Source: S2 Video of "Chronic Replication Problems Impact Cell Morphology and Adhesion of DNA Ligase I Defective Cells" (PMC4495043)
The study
The authors work with 46BR.1G1, an SV40-transformed human fibroblast line from a patient with a mutation in the replicative enzyme DNA ligase I, which earlier work showed to carry chronic low-level DNA damage. They compare it with derivatives given wild-type ligase I, and ask whether DNA damage signalling through the kinase ATM has any bearing on cell shape, adhesion, movement and gene expression.

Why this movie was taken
It is one of three matching time-lapse films (control fibroblasts, 7A3, 46BR.1G1). This one shows 7A3 cells, which are 46BR.1G1 cells stably expressing tagged wild-type ligase I. Cells were seeded sparsely in a 6-well plate and filmed with a 20x objective on an inverted microscope with temperature and CO2 control. The image is a single greyscale transmitted-light panel, apparently phase contrast, with no fluorescent marker. No drug is mentioned in the caption, so the cells are presumably untreated. The file has 577 frames. Frame interval, total duration and scale are not given.

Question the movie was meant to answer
What shapes do 7A3 cells take at low density, and how do individual cells move over time (path length, speed, directionality)?

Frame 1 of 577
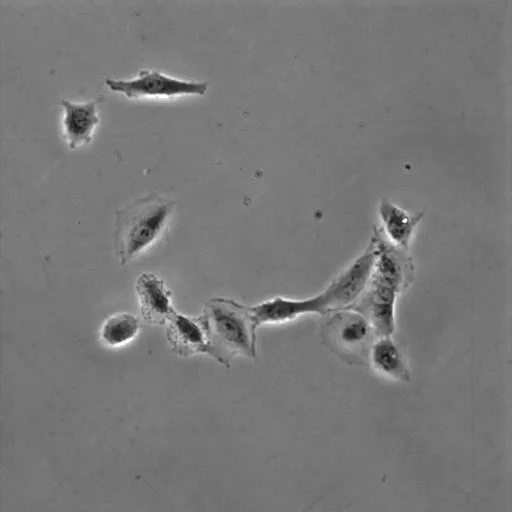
These are 7A3 fibroblasts, 46BR.1G1 cells given back wild-type DNA ligase I, the enzyme that seals Okazaki fragments during replication. The parental line carries chronic low-level damage, so the comparison asks whether relieving it, and any ATM signalling it drives, alters how cells adhere, shape themselves and move. Fibroblasts in general crawl by pushing out an actin-driven lamellipodium, anchoring it through integrin adhesions, and pulling the rear forward with myosin. At low density each cell can in principle be tracked with few neighbours to constrain it.

The population is already attached but varied in shape. One isolated cell is a bipolar spindle; another has drawn its thick, nucleus-containing body into a ridge beside a broad thin lamella, suggesting a polarised front. Several cells are polygonal, with concave edges stretched between anchored corners, as expected under contractile tension. Most touch in a loose chain, one bridging the gap through a long process, so neighbours may still influence their paths. A compact, halo-bright cell is weakly spread, either entering mitosis or poorly attached. The two cells beside it have granular margins and may be sister cells respreading, or simply ruffling or stressed. A single frame cannot settle these, nor show direction of travel.

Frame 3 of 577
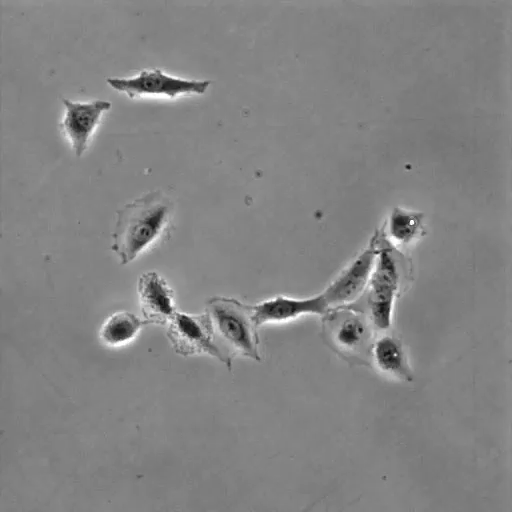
The cells are remodelling their edges faster than they are moving their bodies: protrusion and retraction are already visible, while most nuclei have barely shifted. The small isolated cell changes most clearly. It replaces its short, multi-cornered outline with a triangle, sending one arm toward the neighbouring spindle cell and drawing out a tapered point on the opposite side. Probably actin-driven extension is concentrating at a few adhesive corners while myosin tension straightens the edges between them, but two competing arms do not yet make a stable front.

In the cluster, the granule-bearing cell at the top shortens, becomes compact and draws its body away from the cells below. Contraction with release of adhesions on that side would explain this; contact-triggered repulsion is possible but unproven. The lone cell with the broad lamella ruffles its margin without advancing its nucleus. The halo-bright cell stays rounded and undivided, with a thin strand now clearer between it and its granular neighbour, so mitosis or weak attachment both remain possible.

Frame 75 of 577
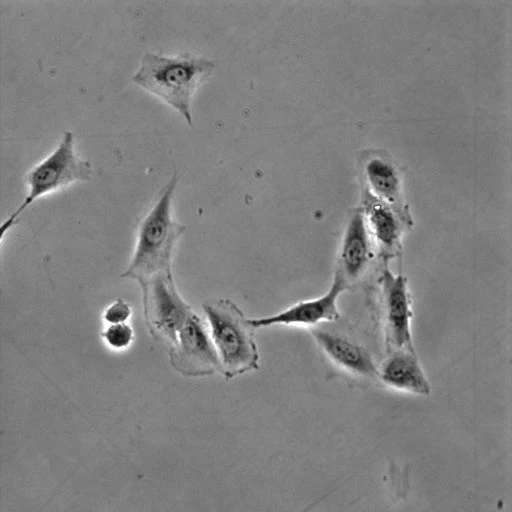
The halo-bright cell divides, but weak spreading came before mitotic rounding: it stays a dark, compact oval for about a third of the interval, then rounds into a bright sphere and soon cleaves. Its two daughters are still compact, so their adhesions have been slow to rebuild. Their two granular neighbours instead flattened and smoothed, which supports respreading, though no division was seen to make them sisters.

The loners differ in how far they travel. The small cell carries its nucleus nearly one cell diameter from its start, drawing out a long thin process, while the former spindle cell becomes a broad, multi-cornered sheet with little net displacement. Lamellipodia probably compete around its edge, so remodelling does not become directed travel. The broad-lamella cell elongates and now touches the respread pair.

In the right-hand group, a dark column resolves into two cells that separate, and a compact cell stretches into a spindle. The bridging cell shifts toward this group, thinning its far end into a tail, probably because old adhesions there release slowly.

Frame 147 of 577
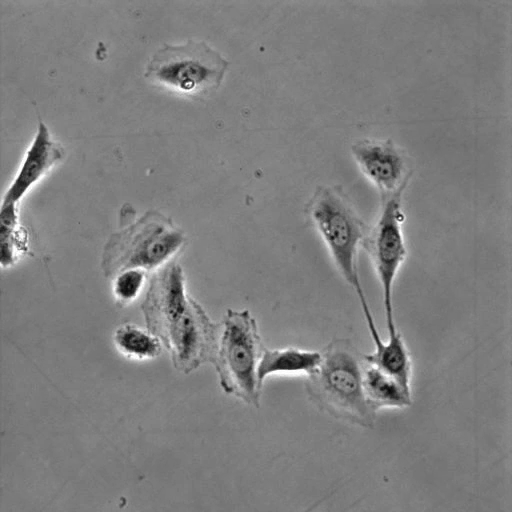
The cells are repeatedly making and releasing attachments, so much of their movement is reversal rather than directed travel. The small loner loses its long process, springs back, then returns to the field edge and touches a ragged cell there. That process may therefore have been a tether to this off-field neighbour, not simply a tail as I described it.

On the right, the bridging cell drops its upper contact and compacts between two neighbours, probably by myosin-driven retraction once adhesions let go. The dark column cell shortens downward. Two cells above it become joined to it by processes, and late in the interval these thin and lengthen as the bodies separate.

The broad-lamella cell swings its tail around, then retracts it while opening a new lamella on the opposite side. The top loner loses its point, spreads as a disc and barely travels; a refractile particle moves from its margin to its nucleus, perhaps carried by actin flow. The daughters separate but remain poorly spread.

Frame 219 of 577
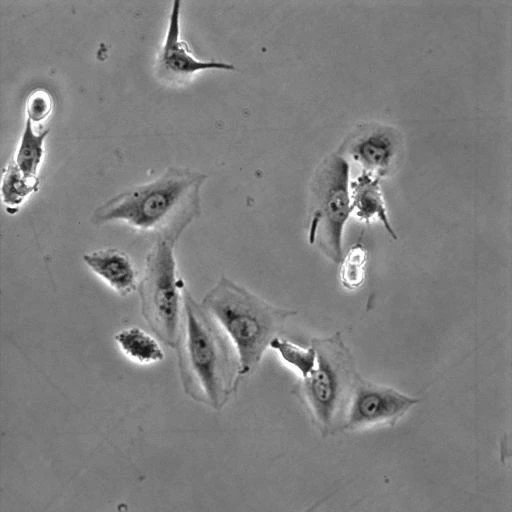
Division now interrupts migration: two tracked cells divide, so these complemented fibroblasts are actively cycling. The dark column cell first crosses the gap along its processes, lets go of its lower neighbour and joins the upper pair, so the strands I read as separating cells ended as its route upward. It then rounds up, probably as mitosis dismantles its adhesions and stiffens its cortex, stays tethered by thin retraction fibres and cleaves; its two bright daughters are still pressed together. The bridging cell cleaved slightly earlier, while arms thinned to threads still held it on both sides, and its daughters are already flattening side by side. The small left loner has just balled up from a long spindle, probably entering mitosis.

The earlier daughters diverge: one spreads and becomes pointed, the other stays compact and granular, so sisters can regain adhesion at different rates. The former disc-shaped loner drifts toward the field edge while collapsing into two thin arms, and the middle cell of the upper trio contracts into a spiny body, whether from rounding or stress is unclear.

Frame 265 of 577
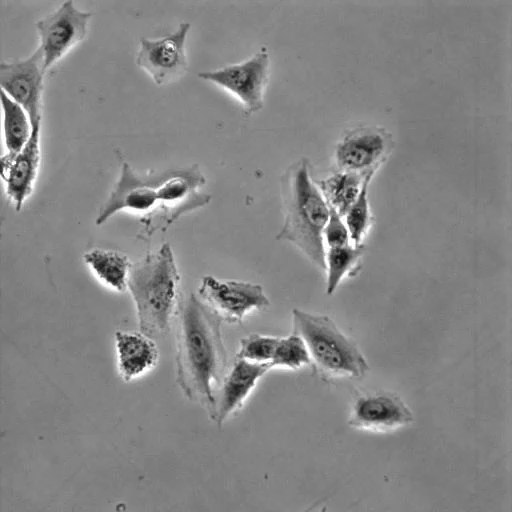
A burst of division now dominates this population, breaking migration into short stretches between mitoses. The balled-up left loner cleaves first: one daughter stretches upward as a spindle, trailing a strand to its sister, then breaks free. The spiny cell of the upper trio and the two-armed top loner each round up and yield two daughters, so the contraction I called ambiguous was preparation for mitosis rather than stress. The polygonal cell in the middle chain does the same; one daughter spreads upward while the other slides down beside a neighbour.

The broad-lamella cell rounds late, leaving beaded retraction fibres, and is already two bodies joined by a narrow waist, with thin sheets spreading outward on both sides. Adhesions kept along those fibres probably guide this rapid respreading. The first daughter pair still looks granular and has barely travelled, so recovery varies widely. The lowest cell on the right loses contact with its neighbour and becomes a lower-right loner. The near-coincident divisions may reflect partial synchrony after seeding, but that is a guess.

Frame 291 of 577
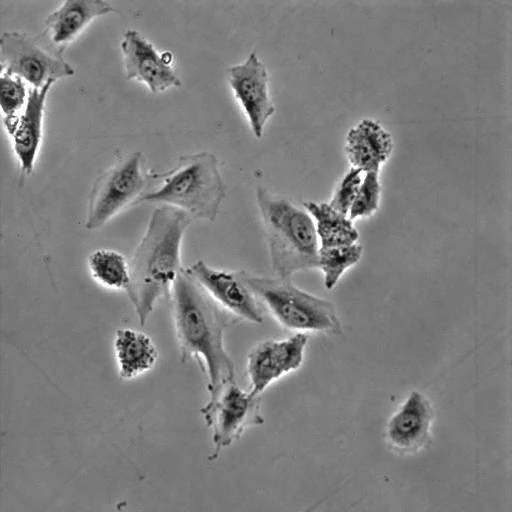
The cells are leaving mitosis and regaining adhesion at very different rates. The broad-lamella cell's daughters flatten quickly into thin sheets with distinct nuclei, still joined by a narrow strand, while the neighbour below stretches up to touch them. The first daughter pair stays compact and granular. The upper cell of the right-hand group and the two small cells at its base now look the same, probably from dense surface blebs or ruffles on weakly spread cells; entry into mitosis or stress cannot be excluded.

The top sisters touch through a long process: the recipient, flat when first touched, turns compact and ragged, then respreads as the process withdraws and its owner becomes a spindle. This order resembles contact inhibition of locomotion, but one encounter cannot prove it, and the recipient had been just as ragged soon after its birth. The refractile particle stays nearly still as the cell slides from beneath it, so here it is not being carried by actin flow.

In the middle chain, the polygonal cell's lower daughter breaks away downward with beaded, retracting edges. The bridging cell's two daughters, side by side since their birth, now share one outline; close overlap of sisters is likelier than fusion.

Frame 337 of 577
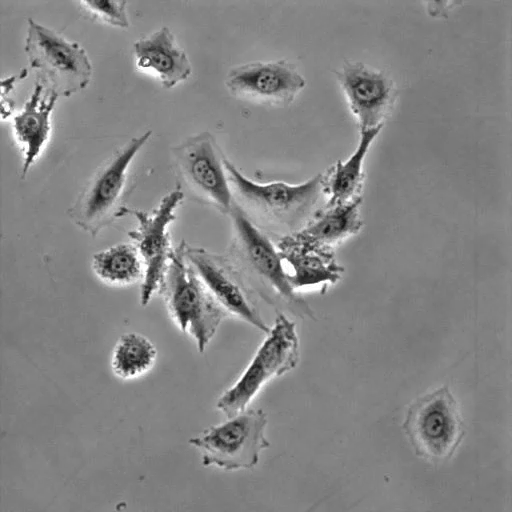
The granular, compact state is largely reversible here, not a prelude to division. The top cell of the right-hand group, which might have been entering mitosis, instead elongates, smooths and spreads as one flat cell, while a neighbour below draws a tapered process toward it. The two at the base flatten, then roughen again, as expected if surface blebs or ruffles come and go while adhesion fluctuates.

Beside them, the polygonal cell reaches the nearer broad-lamella daughter. It then stretches into an arc with its nucleus along a smooth concave edge, probably an actomyosin cable under tension between anchored ends. The broad-lamella sisters lose their connecting strand, and the outer one becomes a spindle.

Their stretched neighbour abruptly collapses into a spiny body; earlier cells did this before mitosis, but contact-induced retraction is also possible. Of the first daughter pair, one finally begins flattening and the other stays round and granular. The breakaway cell respreads with several corners. The bridging cell's paired daughters lengthen together, and two bodies can again be told apart, so they are overlapping sisters rather than a fused cell.

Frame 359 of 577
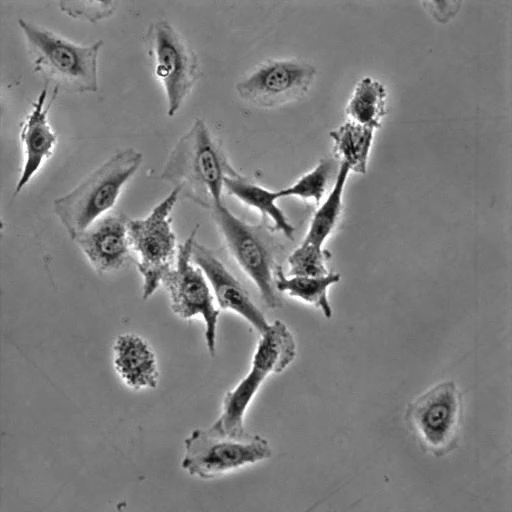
Mitosis cuts off migration again, and the arc-shaped cell shows how old anchor points steer its daughters. It first withdraws its broad sheet, then rounds fully while beaded retraction fibres still run to its former ends. It soon cleaves, and the daughters flatten in opposite directions roughly along those tracks, staying joined by a narrow bridge. This fits my earlier guess, and work in other cells where daughters respread along retraction fibres into the mother's footprint [PMC7614879]. The concave edge I read as a tension cable was therefore lost at mitotic entry, probably as stress fibres and adhesions disassembled.

The top right-hand cell also rounds into a sphere, then breaks abruptly into three unequal lobes that turn granular. It is dividing, but a multipolar split and a bipolar one with a large bleb look alike here. Below it, a neighbour stretches into a spindle and touches the granular cell above.

The stretched neighbour that had collapsed respreads without dividing, so that contraction did not lead straight into mitosis. Of the first daughter pair, one flattens against a neighbour; the other briefly grows pointed, then roughens again. The bridging cell's daughters narrow between their two bodies.

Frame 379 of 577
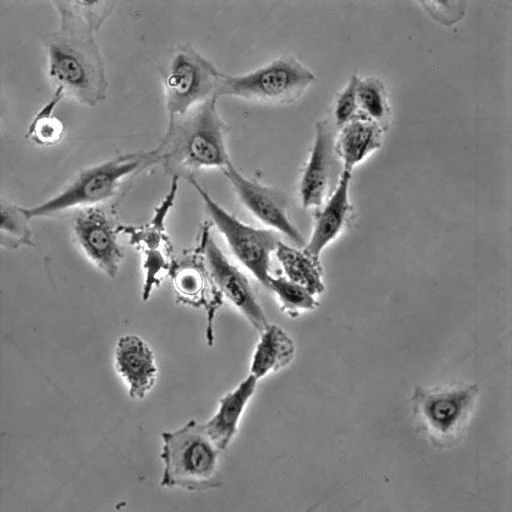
Three more cells enter mitosis almost together, but they spend different times rounded. The spiny loner on the left rounds first and is still an undivided sphere, tethered by a strand toward the cell above. The stretched neighbour that had collapsed and respread rounds later yet has already cleaved, and its two daughters are beginning to flatten within its old arms. Its earlier spiny collapse therefore came well before mitosis, with a respread state in between. The cell below it has just balled up inside a fringe of retraction fibres. Slower chromosome alignment or checkpoint release could delay the loner, but chromosomes cannot be resolved here.

The arc cell's daughters first draw closer, then lose their bridge and become separate spindles; this fits abscission, though a bridge can thin beyond view. The top right-hand cell's division first shows three dark bodies in a triangle, then two nucleated cells with a small granular body between them. A three-way, multipolar division is therefore likely, though the third body shows no clear nucleus.

The two top cells link through a process and stay connected, while the cell below spreads up to meet them. Contact therefore does not always trigger the retraction suggested earlier.

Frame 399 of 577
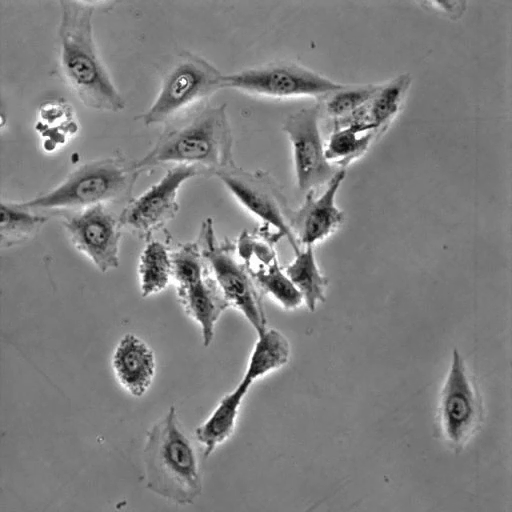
Mitosis now splits cells on very different schedules: two divide promptly, while the long-rounded left loner ends its rounding violently. It loses its tether and stays spherical for most of the interval, then abruptly becomes a cluster of rounded blebs without yet showing two daughters. Delayed mitotic exit with strong cortical blebbing, failed division and early apoptosis all look alike at this point, so its fate is open. The cause of the delay is unknown, and one cell says nothing about ligase I.

The cell fringed with retraction fibres cleaves early, and its daughters flatten toward its old arms. A long spindle beside it withdraws its process, rounds and splits within a few frames, as most cells here do, so the loner's delay was unusual.

The earlier dividing cell's daughters diverge: one stretches up to the cell above, the other stays compact. The lower-right loner remodels from triangle to tapered spindle with little net travel, and the upper spindle reaches the right-hand group.

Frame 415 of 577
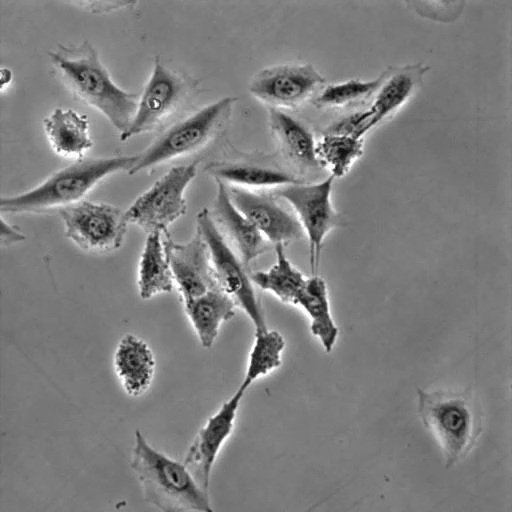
The left loner survives its violent blebbing: the blebs gather into one bright body, which pinches into two lobes, rounds again and reattaches within one granular, spiny outline. A late cleavage whose daughters stay pressed together would explain this, and so would a furrow that opened again to leave one binucleate cell. Its nuclei cannot be counted yet, but its rounding lasted several times longer than its neighbours'.

The rapidly dividing spindle instead leaves two daughters that flatten into smooth neighbouring sheets, one with a distinct nucleus. The spindle above them swings across their tops. Beside them, a compact cell first elongates upward to the granular right-hand cell, then broadens into a triangle while its rear thins to fibres still attached to the cell below, probably because adhesions there release last.

The two top cells lose their connecting process, so their contact was lasting but not permanent. The lower-right loner broadens again with little net travel, and the compact first daughter stays granular.

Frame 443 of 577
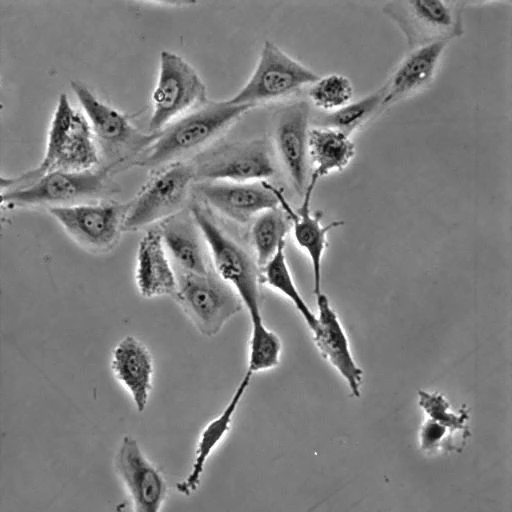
Loss of spread area does not mean loss of anchorage here: the triangular cell below the right-hand group collapses its sheet into a small body with thin, branched arms. Its ends hold to the granular cell above and the cell below throughout, so lamellar actin probably withdraws while a few adhesions persist. It has not rounded, so mitotic entry is unproven.

The lower-right loner instead balls up quickly, then becomes three-lobed and finally two ragged, unequal bodies. Division is likely, with violently blebbing daughters, but failed cleavage or death is not ruled out. The left loner's granular outline spreads into a triangle with a nucleus near its tip and perhaps a second below, so it remains viable and may hold two daughters.

Below the branched cell, two granular neighbours, most likely the dark column cell's daughters, part; one then smooths and extends a long process back to the other, so contact is remade after separation. The compact first daughter stays granular with a visible nucleus and a pointed end. A small upper right-hand cell rounds up and turns granular, with its fate still open.

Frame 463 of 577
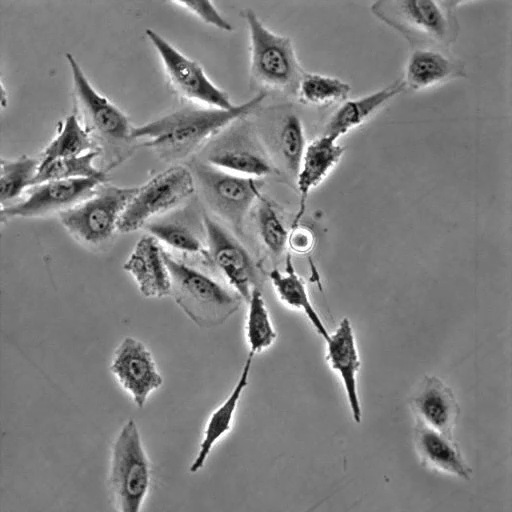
Mitotic entry is now the best reading of the branched cell's collapse. It withdraws its body from the tapering arms and becomes a smooth, bright sphere, probably through cortical stiffening as adhesions disassemble. Thin strands stay attached above and to the side, but the lower arm thins to a thread and leaves a small fragment behind, so retraction is uneven. It has not cleaved.

The lower-right loner did divide: its two ragged bodies flatten early in the interval into nucleated sisters, so the unequal, blebbing shape was a brief post-mitotic state, not death. The left loner also appears to have divided after its long rounding: the granular triangle resolves into two cells, each with its own nucleus, so a late but completed cleavage now fits better than slippage into one tetraploid cell. These sisters took far longer to come apart visibly than others here.

The small upper right-hand cell relaxes from round to angular without dividing, and the particle-bearing top cell roughens, then smooths into a spindle. Both fit reversible cortical contraction.

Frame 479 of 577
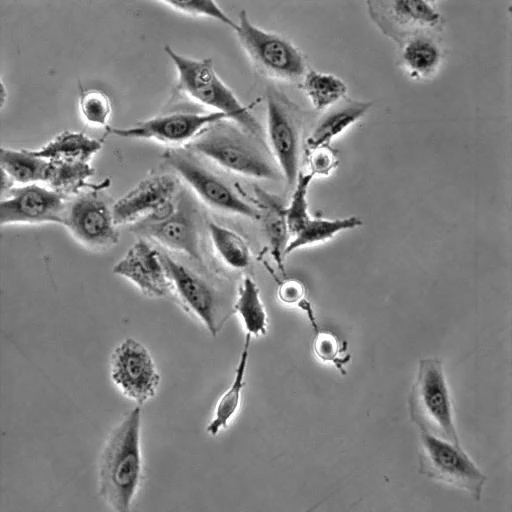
A new wave of mitosis runs through the right-hand group. The branched cell's sphere cleaves early, settling its collapse as mitotic entry. One daughter briefly stretches down the old lower track, then withdraws and points outward, while its sister keeps contact toward the granular cell above. Retained fibres therefore seem to bias early respreading without fixing the final direction.

The neighbour below rounds next, then the long-tailed cell beneath it, then the granular cell above; the left spindle also balls up late. None has cleaved. Kinked, beaded strands remain around the two lower spheres, probably because cortical contraction draws in membrane faster than adhesions release. The clustering follows family lines: the two lower spheres are most likely daughters of the dark column cell, and the branched and granular cells daughters of the spiny cell, all born around frames 211 to 243. The wave therefore comes about one cell cycle, some 220 to 265 frames, after that burst.

The small spindle at the upper right loses its thin link to the edge cell, which draws into a compact body, while the small cell beside them becomes a granular disc, as expected if adhesion falls. By contrast, the lower-right sisters elongate and spread, keeping contact with little net travel.

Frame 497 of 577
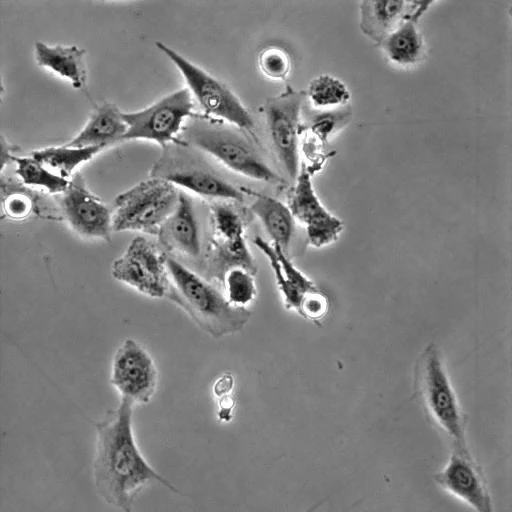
The mitotic wave spreads and most rounded cells now complete cleavage, but at unequal speeds. The left spindle cleaves first; one daughter crawls away as a ragged body trailing a thin strand, while the other stays against the chain. A middle-chain cell rounds, splits and begins flattening within this interval. The upper of the two lower spheres also cleaves and respreads along its old upward tracks, supporting guidance by retained fibres. Its sister, the lower sphere, stays undivided and is drawn toward it. The granular right-hand cell stays spherical for most of the interval, then breaks into bright lobes, so cytokinesis is probably under way. The top cell and one at the left edge have newly rounded.

The bridging cell's daughters part at last as the long process between them is withdrawn. The far one balls up, then pinches quickly into two bodies, consistent with division; its sister compacts into a spiny body.

The upper-right edge cell briefly touches the nearby spindle through a thin process, then both retract, resembling contact inhibition of locomotion.

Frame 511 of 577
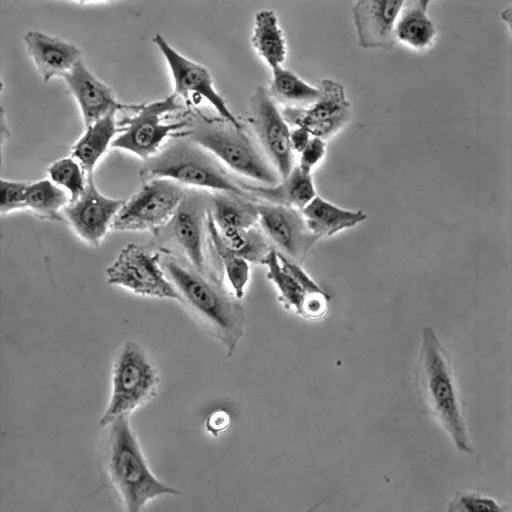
The mitotic wave is giving way to respreading, with most daughters regaining adhesion. The top sphere, the left-edge sphere and the granular right-hand cell all cleave. The left-edge daughters flatten quickly into nucleated cells; of the top pair, still linked by a narrow strand, one smooths while its sister stays granular, and the right-hand pair remain small and compact.

Below them, the branched cell's two granular daughters spread into nucleated cells divided by a sharp cleft. The upper sends a long process between neighbouring sheets, probably actin-driven extension along available substrate. The sphere at the cluster's lower edge stays undivided although its sister has cleaved and respread, so a mitotic delay is possible.

The bridging cell's far daughter fails to complete what looked like division: its two bodies slide back together into one small, bright body that blebs without spreading. A regressed furrow, two daughters stacked together, or a dying cell could look like this.

The lower-right sisters stretch their link until it is lost, then part; one is a spindle, the other heads out of view. The cell beside the particle-bearing spindle withdraws one edge into finger-like retraction fibres, while the particle ends up at the spindle's margin, perhaps because adhesion to the cell is weak.

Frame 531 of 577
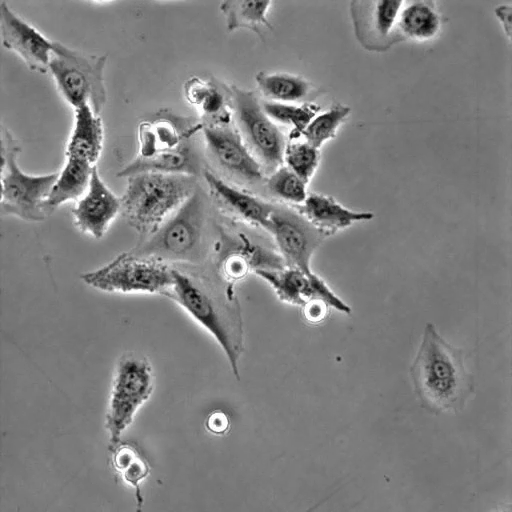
Mitosis resumes as the earlier daughters respread, so the previous wave had not ended. The cell that had withdrawn into finger-like fibres and the particle-bearing spindle both round, showing that the first cell's edge withdrawal led into mitosis. The spindle rounds at about the same time but cleaves sooner; its neighbour stays spherical longer, held by beaded retraction fibres, and has only just become two irregular bodies. The lower cell of the left pair, which broke away from the middle chain, balls up and splits almost as fast, keeping a strand along its old tail. It and the particle-bearing cell were both born in the burst around frame 240, so about 285 to 290 frames separate their divisions.

The teardrop-shaped daughter of the bridging cell rounds too, while the nearby sphere remains undivided. That sphere's prolonged rounding fits a mitotic delay, perhaps a checkpoint arrest, though death is possible. The teardrop cell's isolated sister blebs, then becomes smooth and round without spreading, so its viability remains uncertain.

The top sisters lose their strand; the granular one moves away upward, then spreads with a fringed edge. The lower-right spindle shortens and broadens into a polygon with little net travel, probably as lamellar protrusion loses its bipolar bias.

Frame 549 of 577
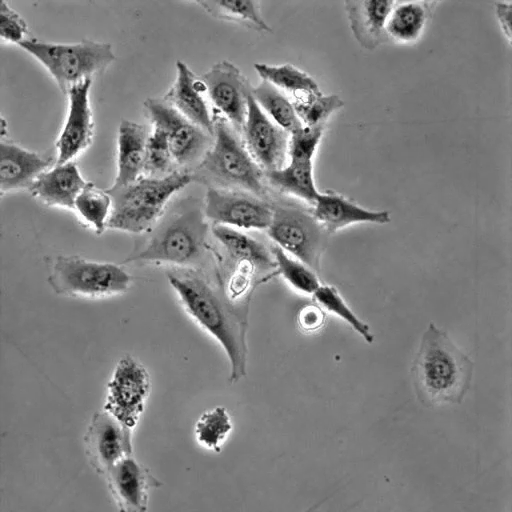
Respreading dominates, and the speed of recovery differs between cells. The particle-bearing spindle's daughters flatten first into separate nucleated cells. The two bodies beside them stay bright longer, settle into a dark granular stage, then spread into nucleated cells, which confirms that division. The lower-left daughters also flatten quickly, while the cell above them smooths and turns granular again, consistent with fluctuating cortical contraction.

In the lower cluster, the former teardrop cell pinches into two bright lobes, so it is in late cytokinesis or has just divided. The sphere at the cluster's edge, rounded far longer, still has not cleaved, which strengthens the case for mitotic delay.

The bridging cell's isolated far daughter abruptly loses its halo and becomes a dark, spiny, granular cell. The left loner looked like this as it reattached after its long rounding, so this cell is probably intact, though dying with blebbing remains possible.

The granular cell at the cluster's left smooths and pulls away from the spindle beside it, leaving a thin strand, as adhesion or tension there gives way.

